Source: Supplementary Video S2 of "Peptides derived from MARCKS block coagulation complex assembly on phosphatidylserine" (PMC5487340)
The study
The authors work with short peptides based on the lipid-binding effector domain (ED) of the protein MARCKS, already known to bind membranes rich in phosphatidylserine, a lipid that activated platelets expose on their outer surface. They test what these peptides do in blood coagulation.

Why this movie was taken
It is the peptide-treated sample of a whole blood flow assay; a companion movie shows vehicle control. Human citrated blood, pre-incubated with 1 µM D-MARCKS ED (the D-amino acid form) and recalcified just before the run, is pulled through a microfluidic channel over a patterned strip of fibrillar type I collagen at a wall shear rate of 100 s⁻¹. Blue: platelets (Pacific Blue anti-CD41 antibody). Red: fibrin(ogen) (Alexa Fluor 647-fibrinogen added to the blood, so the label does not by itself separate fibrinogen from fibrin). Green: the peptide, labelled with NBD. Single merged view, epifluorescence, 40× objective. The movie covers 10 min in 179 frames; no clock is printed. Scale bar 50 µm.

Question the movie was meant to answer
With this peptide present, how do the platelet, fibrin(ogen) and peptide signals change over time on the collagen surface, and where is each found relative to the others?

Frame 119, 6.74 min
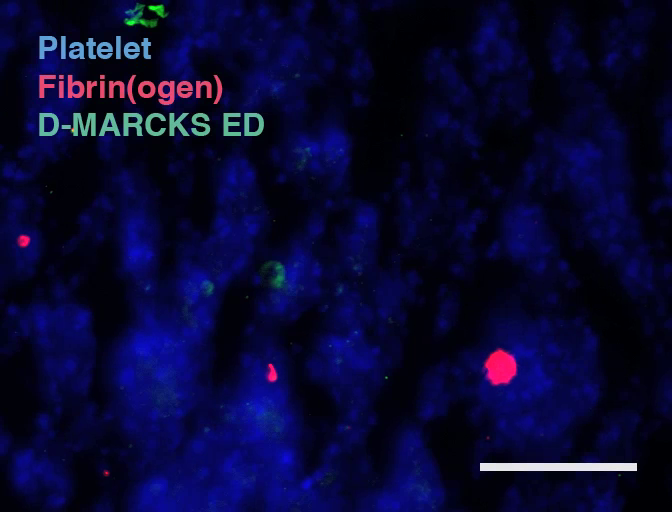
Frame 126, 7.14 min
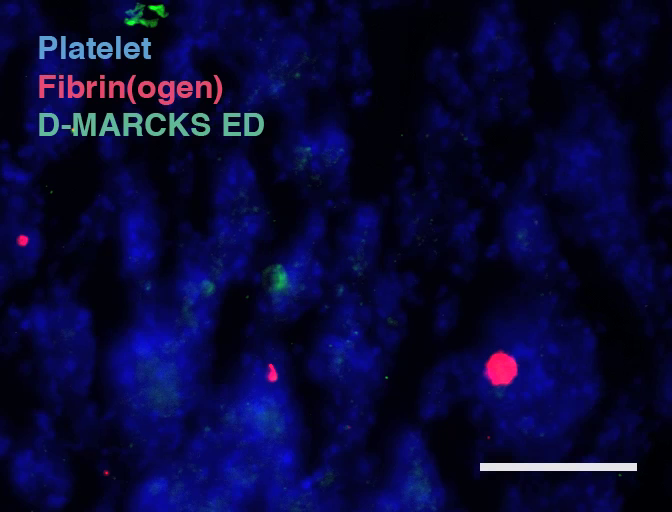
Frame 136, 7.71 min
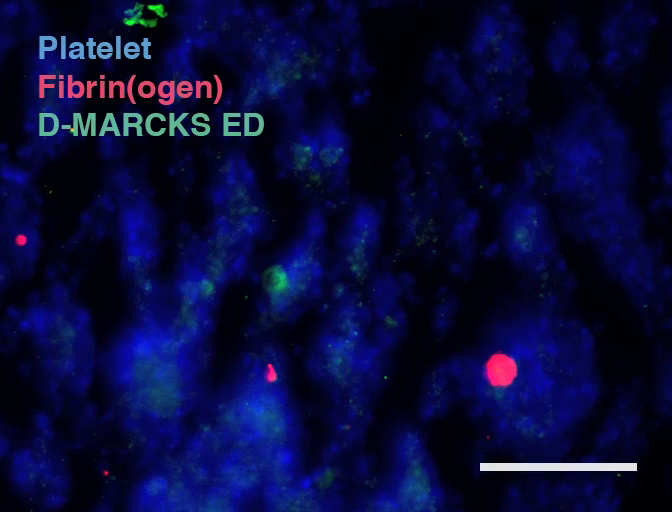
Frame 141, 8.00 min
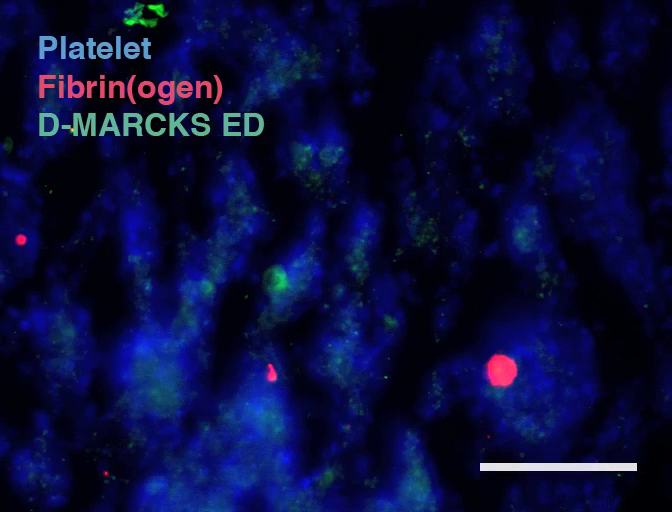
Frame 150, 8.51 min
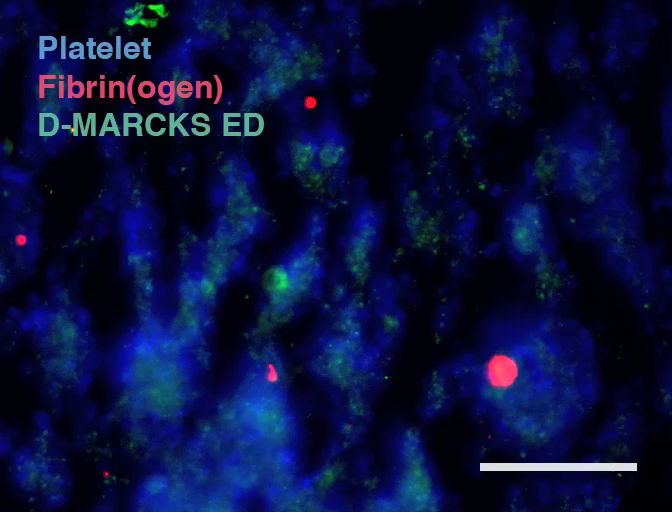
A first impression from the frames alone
Peptide-rich cores inside peptide-poor CD41 margins, possibly an imprint of platelet age. Frames: by 9 to 10 min, peptide fills the middle of each strand or patch, while a CD41-positive border stays largely unlabelled. On the arms, the labelled core looks about as wide as the narrower aggregate seen around 5 min, before the late margin growth. Established: procoagulant platelets elsewhere concentrate in thrombus cores, under a less activated shell. Inference: each platelet may need several minutes of residence before it binds peptide, so the late-recruited rim is still negative. If so, the peptide map records recruitment history as well as depth in the thrombus. Haze from a tall aggregate could also produce a CD41-only halo.

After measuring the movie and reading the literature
Peptide marks clump centres before their edges
In one field of flowing human blood on collagen, a fluorescent peptide that binds activated platelets was denser in the middle of platelet clumps than at their edges, and denser where platelets had settled earlier, but the movie cannot tell whether platelet age, closeness to the collagen, or out-of-focus blur causes this.

Platelets that turn procoagulant expose phosphatidylserine, which this peptide binds. The first reader saw peptide filling the middle of aggregates late in the run while a CD41-positive border stayed poorly labelled, and proposed that the border is too young. What would settle it, optical sections with tracked platelets and a second probe, does not exist for this movie; everything below is one field.

The gradient is real. At 10 min peptide/CD41 is about 0.4 at the edge and near 1 beyond 8 µm, at 3 of 3 thresholds, and is flat before peptide builds up. In 10 of 10 hand-placed sections the peptide is narrower than CD41, though by only about 1 µm in the slanting aggregate the reader named. The border is poor, not empty.

The more striking claim, that the core traces the 5-min aggregate, fails: widths agree within 1 µm in 2 of 10 sections and position agrees as well in 1. Whole-field overlap also does not favour an early outline.

A looser link to residence survives. Spots covered earlier carried more peptide in 49 of 55 blocks, with loose matching. Residence adds to edge distance, CD41 and blurred CD41, partial correlation 0.31-0.45, including after correcting a channel offset, and lifts held-out R2 from 0.57 to 0.66. Edge distance is as strong a predictor at two thresholds. Late-covered areas also rise later.

A fixed wait per platelet does poorly. Median lag falls from 7.4 min to 4.3 min with later arrival, and over half of the labelled latest arrivals lag a minute or less. A shared rise reaching early areas first fits better; its trigger, perhaps thrombin, is untested.

Optics remain the main threat. One epifluorescence plane cannot separate early platelets from basal, in-focus, collagen-touching ones. Blurring peptide by 4-5 µm makes it resemble CD41 more, early CD41 puncta do not match peptide puncta, and late CD41 sits 1.9 µm off the peptide image. Simple haze copies do not account for the whole rim, but that is no substitute for sections. The vehicle movie has no peptide channel, so nothing is replicated.

The source reports core labelling in mice and shows these margins in Fig. 3A without comment. Centre-first, delayed peripheral annexin V binding in aggregates on collagen is already published. What remains is that order with a new probe under flow, plus a modest, confounded residence effect.

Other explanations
1) CD41 haze from tall aggregates as the main cause: about 30%, and very likely a contributor. For: blurring the peptide image by 4-5 µm raises its match to CD41 from r=0.78 to 0.85; late rims look smooth; early CD41 may simply be the better map of the focal, basal plane. Against: haze copies of peptide at 1.3-3.8 µm leave positive CD41 residuals in the rim, and residence still adds with blurred CD41 included. Only a z-stack decides.
2) A fixed several-minute wait for each platelet (the reader's inference): about 5%. Against: lag falls from 7.4 to 4.3 min, onset slope about 0.25 min per min (biased down by the movie's end), and 53-74% of the labelled latest arrivals lag no more than 1 min, though thresholded haze or underlying older platelets could inflate that.
3) Channel offset or video compression: about 5%. CD41 lies 6 px (1.9 µm) towards the top relative to peptide at frames 146-176 and the top-facing rim is poorest (G/B 0.43 v 0.74 at the bottom). A 5-px correction lowers the residence effect but keeps the gradient (0.41 to 1.01).
4) Poor peptide penetration: predicts edge-first labelling, opposite to what is seen.

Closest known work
Nearest: PMC5459805 (opened, passages): human platelet aggregates on collagen in recalcified plasma; annexin V stays at the core, begun by platelets touching collagen, and binds the outer 6 µm after a significant delay, with thrombin proposed as trigger. Same: surface, centre-then-edge order, distance scale. Differs: plasma without red cells, annexin V, confocal, no MARCKS peptide. What is left as new: the order with this peptide in whole blood under flow, and a per-pixel residence effect beyond edge distance and brightness, in one field.
PMC3562181 (opened, passages): cites intravital confocal work with PS only in the thrombus centre; its own data are in vitro clots.
PMC8134743 (opened, passages): PS-positive platelets increase with time under flow; discusses core-to-periphery thrombin.
PMC8745329 (opened, passages): annexin A5 under flow on collagen, scored by area, not position or age.
PMC5487340 (source): peptide in the thrombus core in mice.
PMC7062866 (review opened): no match for core, shell or periphery.
PMC13004377 (abstract only): model of thrombin confinement limiting core size.

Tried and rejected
Content changes in steps of about 5 frames with near-copies between, so I averaged 7 frames; onset resolution is about 0.3 min. Successive CD41 images realign within 2 px. Puncta density in the late zone reaches the old-zone level by frame 176 (peptide 26 v 28, CD41 20 v 16 per 1000 µm2): this speaks against an unlabelled rim, but compression checkerboard and colour leakage make both counts unreliable. Texture by edge distance is dominated by the boundary gradient. The red-speck and green-debris drift check failed or was dominated by growth. A check failed on an import and was replaced by 21. Flow direction was not established. Sections in a check were hand-placed, not random.

